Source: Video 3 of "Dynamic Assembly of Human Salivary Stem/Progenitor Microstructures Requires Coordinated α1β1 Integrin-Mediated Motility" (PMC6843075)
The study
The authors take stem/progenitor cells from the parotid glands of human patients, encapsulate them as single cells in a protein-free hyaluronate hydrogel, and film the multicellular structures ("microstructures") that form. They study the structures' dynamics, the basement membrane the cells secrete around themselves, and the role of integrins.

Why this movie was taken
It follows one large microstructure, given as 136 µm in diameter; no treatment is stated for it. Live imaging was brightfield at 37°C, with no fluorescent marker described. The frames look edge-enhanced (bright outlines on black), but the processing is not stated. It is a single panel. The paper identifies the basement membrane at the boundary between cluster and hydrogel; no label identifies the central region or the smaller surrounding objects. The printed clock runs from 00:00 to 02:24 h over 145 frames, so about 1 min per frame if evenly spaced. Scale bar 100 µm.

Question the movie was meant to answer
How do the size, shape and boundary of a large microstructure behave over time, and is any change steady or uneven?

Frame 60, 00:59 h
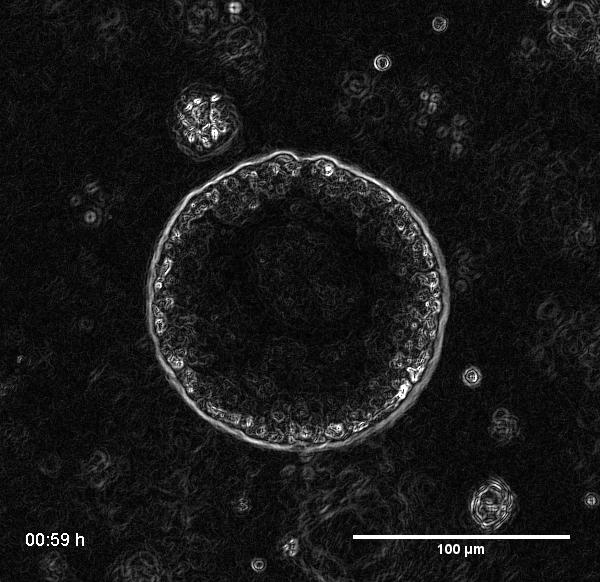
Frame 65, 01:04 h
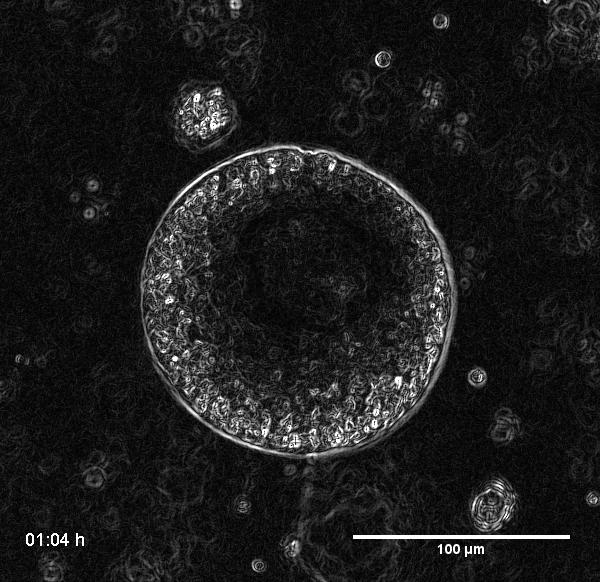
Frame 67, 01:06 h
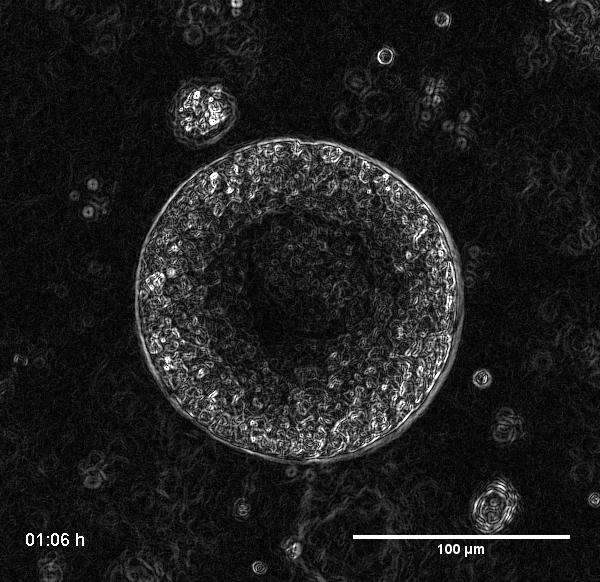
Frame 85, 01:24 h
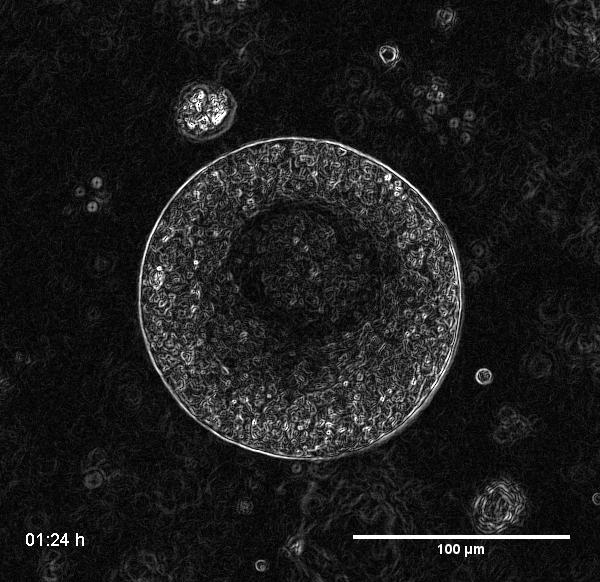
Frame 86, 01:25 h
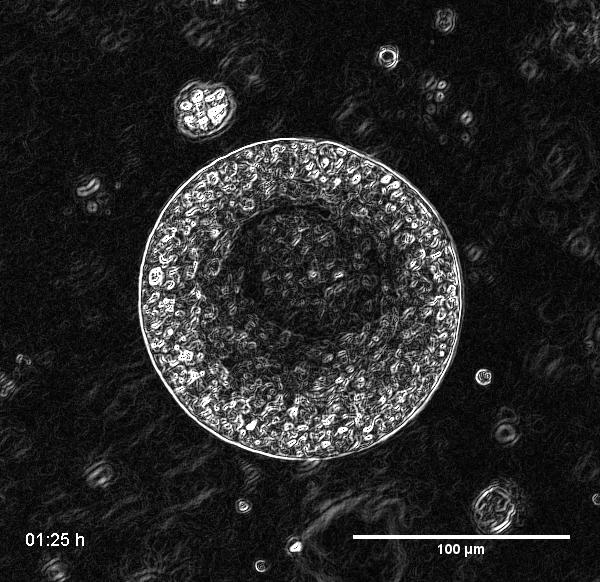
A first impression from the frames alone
The swelling accelerates, stops abruptly, slightly overshoots and then settles. By the notes' measurements the structure gains about 6.5 µm in diameter over five minutes, fastest at the end (2 µm/min). It then gains about 3 µm in each of two minutes, about 1 µm more, and stops; it eases from about 150 to 148 µm by about 01:16. Passive water entry after a step in osmolarity, or simple elastic recoil, should be fastest at the start and decay. Acceleration followed by a sharp stop suggests a process that builds on itself and then meets a limit. Examples are progressive loss of contractile tension or cell-to-cell spread of channel opening, stopped when the basement membrane becomes taut. The small relaxation could be regulatory volume decrease or membrane creep. An external stimulus that ramps up, or a delay in its diffusion through the gel, could give the same curve.

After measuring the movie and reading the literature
Salivary cell balls swell suddenly, overshoot, then settle
In all three swelling events in two movies, a ball of human salivary cells gained a third or more of its volume at rising speed, stopped within one or two frames and slightly shrank back; the cause is not known, and the movie's printed clock probably runs about five times too fast.

What is missing comes first. Nothing in these movies measures water, calcium, contractility or membrane integrity, so the cause of the swelling is untested. A front crossing the tissue is seen in one of three events.

What is seen is solid. A ball of human salivary progenitor cells shrinks slowly for about 60 frames, its rim wrinkled, then grows from 138.95 to 152.7 µm between frames 60 and 68. Steps rise from 0.2 to 3.5 µm per frame; growth stops within two frames and the ball falls back to about 150.4 µm. Noise is 0.09-0.16 µm, and a curve fastest at onset fits far worse than a sigmoid. Two pieces of debris in the gel move apart by about 4 µm and come back by 1.5 µm, which confirms swelling and overshoot without using the boundary, though their steps show the speed-up only loosely. A small brightness step at frame 65 lies inside the rise; the speed-up began before it.

Three of three events, in two movies, share this shape. The large structure of Movie S4 gives back about 11 µm over 50 frames. Its touching neighbour swells about 65 frames later, which speaks against a change in the whole medium.

The clock needs correcting. Fig 4D, the durations stated for Movie S4 and the Methods interval agree with about five minutes per frame; the caption's 1.3 h fits less well.

In the main movie a texture change crosses the ball from left to upper right over about four frames, core last. It survives background normalisation, precedes the brightness step and is absent at a real refocus. The changed fraction leads the volume gain. In this structure, recruitment of tissue could therefore explain the acceleration, and completion the stop. But neither S4 event shows a front, and thinning the main movie to every third frame still reveals one, so sampling does not excuse S4. S4 accelerates without a visible front, so a front is not required. That a taut membrane sets the limit was not shown; the rim does become smooth.

The authors report the expansion, call it 'popping', and plot this curve with its steepening and plateau. They propose cell-number pressure and breakage of perlecan links. No tear is visible, but molecular yield cannot be excluded. The nearest outside paper is on breast acini that swell under detergent and shrink back inside their membrane. New here are the per-frame kinetics, the relaxation in three of three events and the front in one of three.

The decisive test is calcium and cell-volume imaging at 10-30 s intervals, with gap-junction and myosin inhibitors and an osmotic step.

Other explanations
1. Basement-membrane yield, the authors' 'popping' (about 25%). For: it gives sudden expansion in all 3 events, and molecular yield starting at one side could also give a front. Against: the rim is continuous with no visible tear and the structure was shrinking and wrinkled beforehand, not stretched. Brightfield cannot see molecular breakage, so this is not excluded.
2. Loss of contractile tension with elastic recoil (about 20%). For: slow shrinkage and wrinkling before. Against: simple recoil is fastest at onset; progressive loss of tension is not excluded and fits S4 without a front.
3. Medium-wide osmotic or temperature change (about 10%). Against: touching structures in S4 swell about 65 frames apart; the small cluster of the main movie does not swell. For: the main event and the S4-large event both start at about frames 61-62; whether it was one run is unknown.
4. Focus or tracing artefact (under 3%): debris spacing changes with it.
Stop because the membrane becomes taut: untested. Rim roughness falls from about 1.1 to 0.75 px, which fits. Relaxation as volume regulation: untested; membrane creep would lengthen, not shorten, the rim, so that reading is disfavoured (inference).

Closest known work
PMC6843075 (opened): same event and curve. Left as new: per-frame kinetics, overshoot and relaxation in 3 of 3 events, a front in 1 of 3, asynchrony of touching neighbours, the clock mismatch. PMC4684506 (opened), nearest outside paper: breast acini swell within 7 min of detergent, then shrink to initial size inside an elastic basement membrane, and poorly developed membranes fracture. Same: rapid swelling and return inside a basement membrane. Differs: detergent-killed cells, no spontaneous onset. PMC5442728 (opened by search terms): same cells and gel family; no swelling event in the passages read. PMC7708487 (abstract opening only): theory of gap junctions, channels and cortex in spheroid cell volume. PMC8664257 (abstract opening only): osmotic inflation-deflation cycles of Hydra spheroids.

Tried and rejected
First boundary tracker (brightest ridge) jumped to the inner cell layer; replaced by an outer-edge tracker checked on overlays. Saturating and ramp models rejected. Medium-wide trigger tested on neighbours. Front sought in both S4 events and not found; the excuse of too few frames was tested by thinning the main movie and failed. Front re-tested with background normalisation and against the refocus. Drift comparison of the two movies to ask if they were one run: inconclusive. S4-small segmentation at frames 142-145 leaks and was ignored. Literature searches found no spontaneous event of this shape, in open titles and abstracts only.

